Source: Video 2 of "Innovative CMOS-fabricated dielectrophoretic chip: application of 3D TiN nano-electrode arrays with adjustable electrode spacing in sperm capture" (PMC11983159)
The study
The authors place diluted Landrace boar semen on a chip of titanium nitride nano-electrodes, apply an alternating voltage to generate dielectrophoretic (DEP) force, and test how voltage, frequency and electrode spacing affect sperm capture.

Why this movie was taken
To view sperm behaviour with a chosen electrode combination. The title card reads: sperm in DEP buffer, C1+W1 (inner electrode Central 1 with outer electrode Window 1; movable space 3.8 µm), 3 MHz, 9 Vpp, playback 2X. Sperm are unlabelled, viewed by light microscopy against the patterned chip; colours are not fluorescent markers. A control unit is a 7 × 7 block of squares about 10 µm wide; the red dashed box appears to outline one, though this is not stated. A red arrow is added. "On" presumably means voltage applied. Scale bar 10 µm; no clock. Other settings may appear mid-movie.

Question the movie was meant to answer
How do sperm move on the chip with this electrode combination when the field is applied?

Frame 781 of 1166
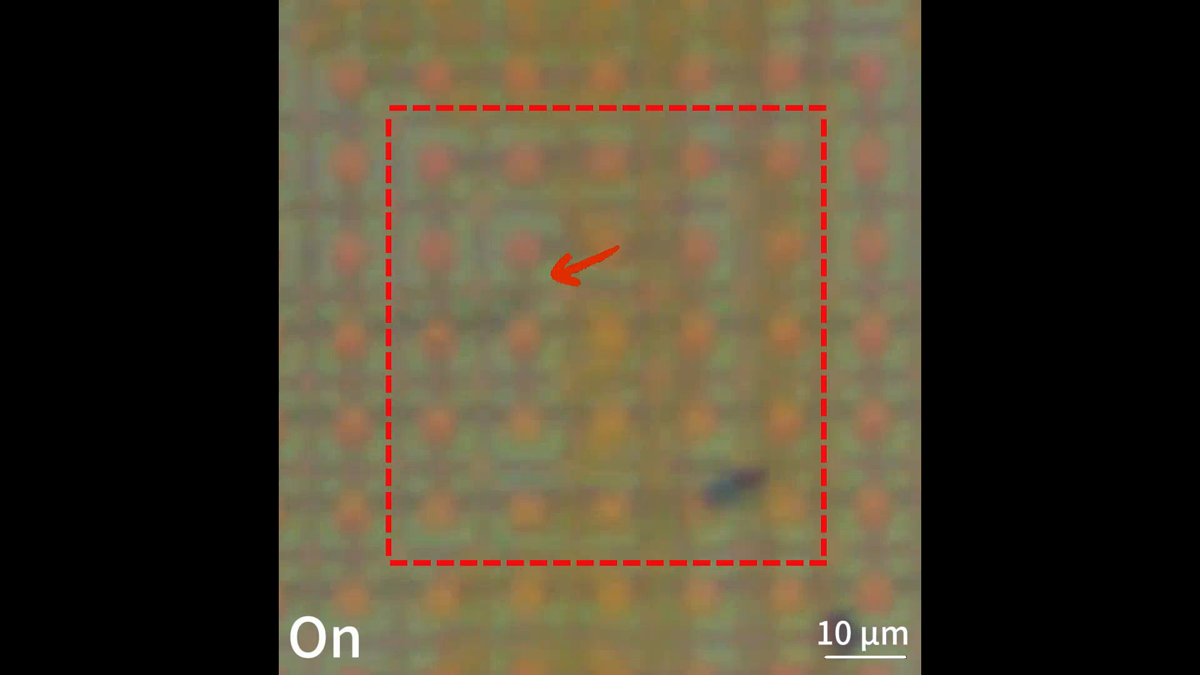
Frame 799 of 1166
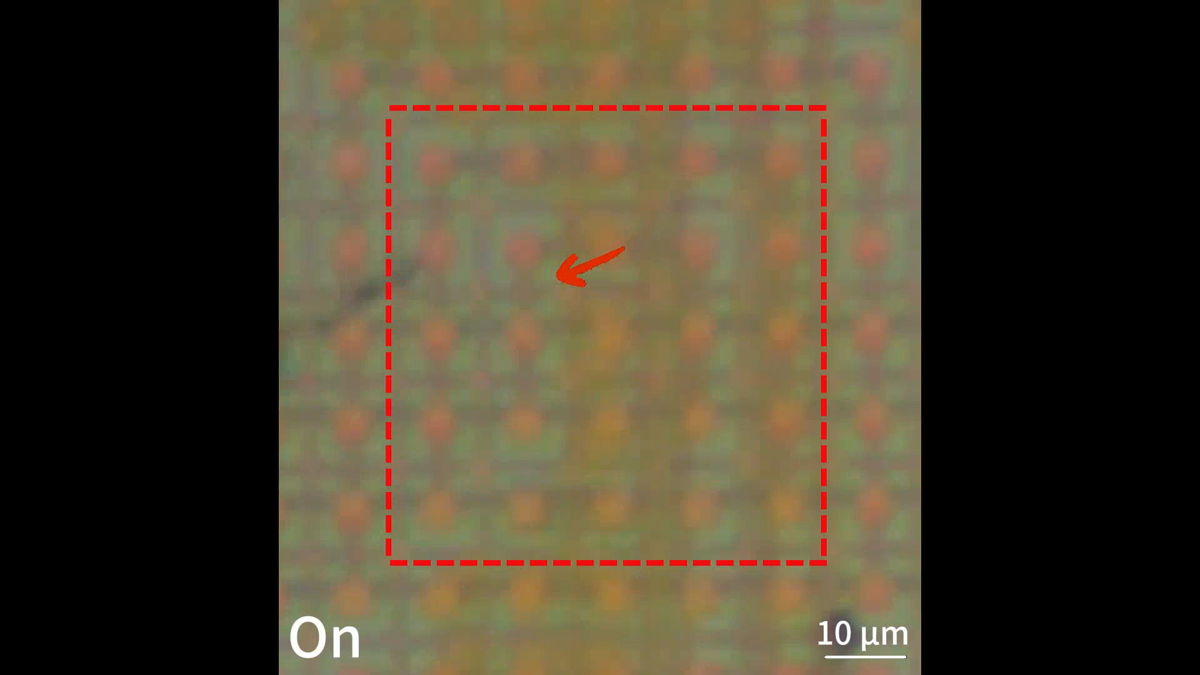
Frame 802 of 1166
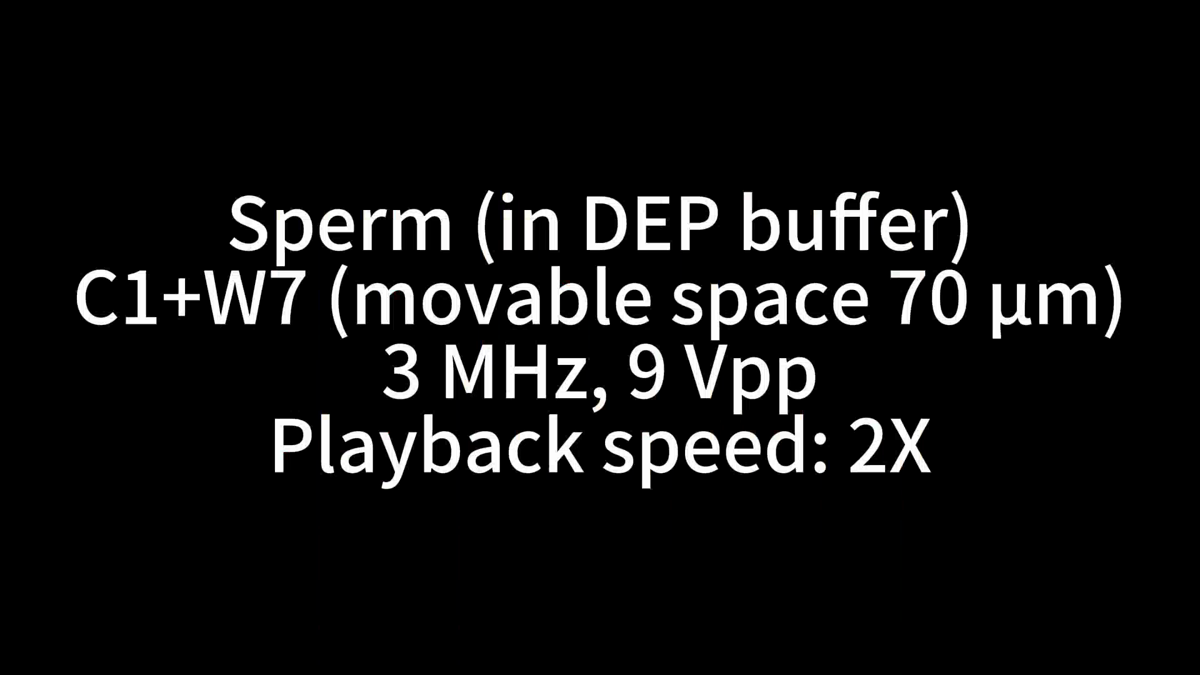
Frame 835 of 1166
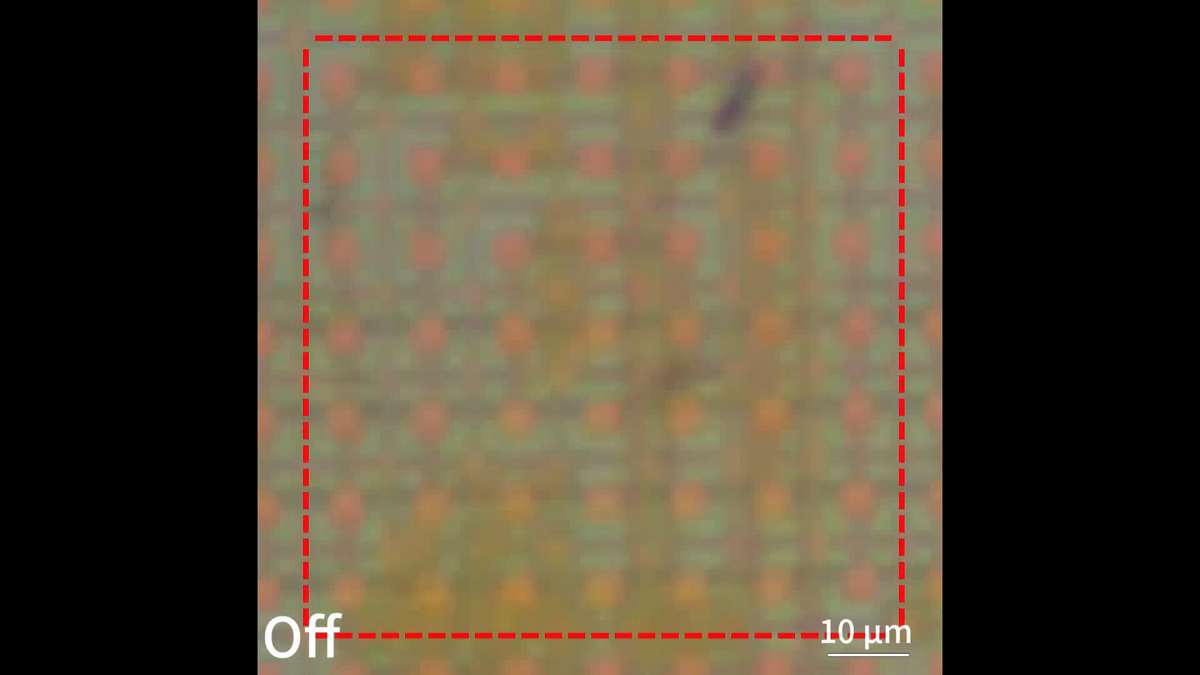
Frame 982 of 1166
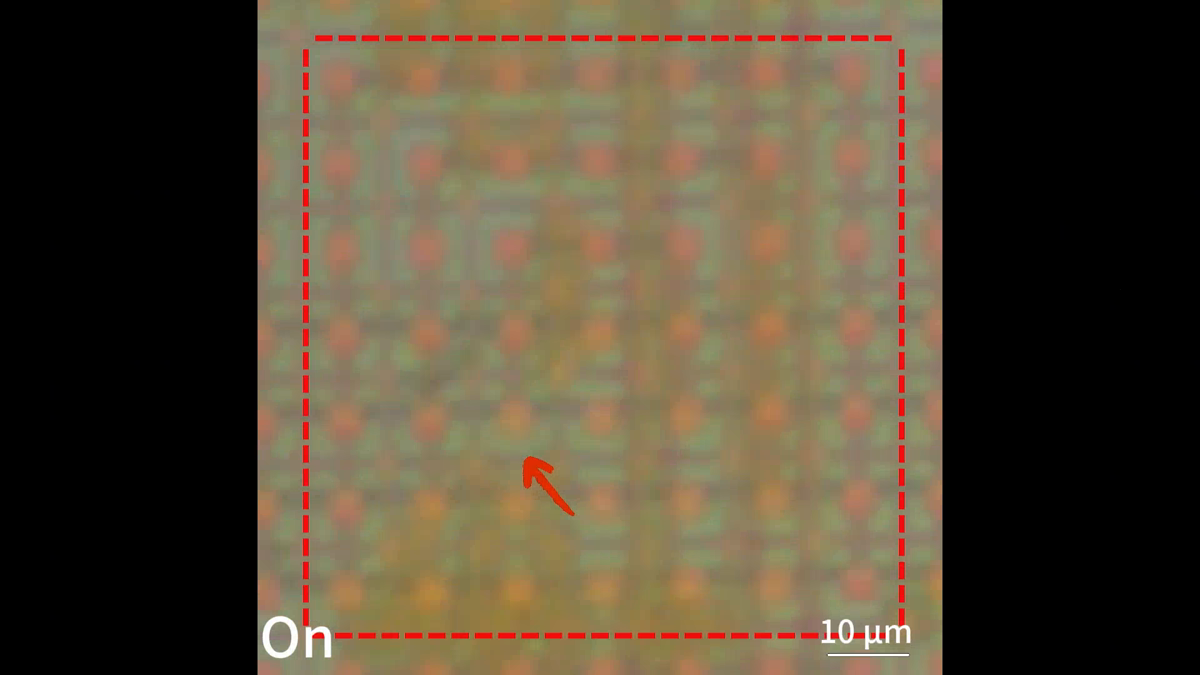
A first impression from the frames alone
One sperm lingers in the same patch across switch-on, a within-cell control showing little field response. A head at about the same place appears at frames 865 (off), 898 (on) and 932 (on), displaced by only about 4 µm between the sampled frames, and it turns and fades throughout. If it is one cell, it was already lingering without voltage, and adding 9 Vpp neither pulled it nor visibly stilled it. The lingering and swivelling used elsewhere as signs of capture can therefore arise without the field in this buffer and on this surface. This is the closest thing to a paired control in the movie.

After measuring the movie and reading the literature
One "captured" sperm was lingering before switch-on
One boar sperm that the movie marks with an arrow as held by the 70 µm electrode net was already turning in the same small patch before the voltage label changed to On, so turning on the spot is not by itself proof of capture, although this one short record cannot show that the field does nothing.

What cannot be tested comes first. There is one usable cell, one switch-on, no voltage record, and only 11 settled off positions. Cause is therefore inferred.

In the C1+W7 clip one sperm was followed through every decoded frame. Its path is unbroken where the label changes from Off (885) to On (887), and no other head is near. The still frames suggested shifts of about 4 µm. Those are right, but between them the head sweeps round a patch about 15 µm wide. It reached this patch at about frame 863, some 22 frames before the field. A neighbouring sperm in the same off period crossed at 13 µm per 10 frames, while this cell's centre moved 1-3 both before and after. Step length, spread and turning rate in the settled off window fall within the range of later on windows. The authors' arrow appears on this cell at 901.

Two measurements weaken the story. The apparent shared 14-frame circling rhythm does not survive as a firm claim: shuffling the steps gives p = 0.15 for the settled off window and 0.36 just after switch-on. And the whole off window, including arrival, is more spread than any on window.

Across 12 arrow-marked clips only this cell was tracked firmly across switch-on. By eye, sperm also linger or turn with the field off in Video1 and Video3, while in C1+W3 the marked cell arrived after On. In Video3 the field seems to matter: a marked cell's drift fell after switch-on, and a pair left after switch-off.

The paper scores hovering or spinning under the field as capture and explains rotation by electrical torque. For this one cell, lingering and turning began earlier, unless the label is late. Mouse sperm circle or spin on surfaces with no field (PMC4354980), so intrinsic swimming is the ordinary explanation, though untested here. Figure 5 has no 0 Vpp bar, but its drop to about 0.39 at 3 kHz limits how much of the score could be field-independent. The follow-up paper records off periods but describes, in passages read, no subtraction of cells already turning.

This is a modest caution about a scoring rule, resting on one cell. It is not evidence that the device fails. The deciding test is blind scoring of hovering and turning, field off and on, in many cells.

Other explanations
1. DEP torque and trapping (the paper's reading). For: cell stays local for over 100 on frames; Video3 drift and departure; capture falls to about 0.39 at 3 kHz (Fig. 5b), so the score does depend on the field. Against: turning precedes the label in this cell. About 5% as the starter of the turning; about 55% that it lengthens the stay.
2. On label late or clip edited. For: no hardware mark of switch-on, cell settles at 863. Against: another sperm crosses freely until about 873. Cannot be tested further; about 10%.
3. Two sperm swapped. Against: continuous path 881-889. About 3%.
4. Attached head or tail. Against a fixed tether: orbit centre wanders and later moves over 20 µm by 1005; transient contact possible. About 20%.
5. Plain erratic swimming rather than circling. For: shuffle tests. About 20%.

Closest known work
Nearest opened: PMC4354980 (passages): mouse sperm that do not roll swim in circles, and loosely tethered ones spin, with no field. Same behaviour; differs in species and no electrodes. PMC12301885 (opened, passages): same group's next chip, 30 s off, 30 s on, 1 min off, counting sperm lingering or rotating after activation; the passages read describe no subtraction of cells already doing so. Listings only, not opened: PMC13187331 (bull sperm circling gaits), PMC5680276 (tethered human sperm rotate), PMC3926395 (optically trapped sperm rotate). What is left as new: one boar sperm on this chip, used as a capture example, that was already turning before the On label.

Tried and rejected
Different cells before and after: rejected by tracking. Drift or frozen frames: none in the frames tested. Step change at 887: not detected, low power. A fixed shared circling rhythm: withdrawn as a firm claim after shuffle tests. No field effect at all: rejected. Automatic on/off label detection failed; label times come from viewed frames, and the Video1 W7+C1 switch is about 1108. The on/off captions in the montages of a check for W1 and W3 are approximate. Crowded Video3 tracks are indicative only. Seconds are not given: frame rate unknown.

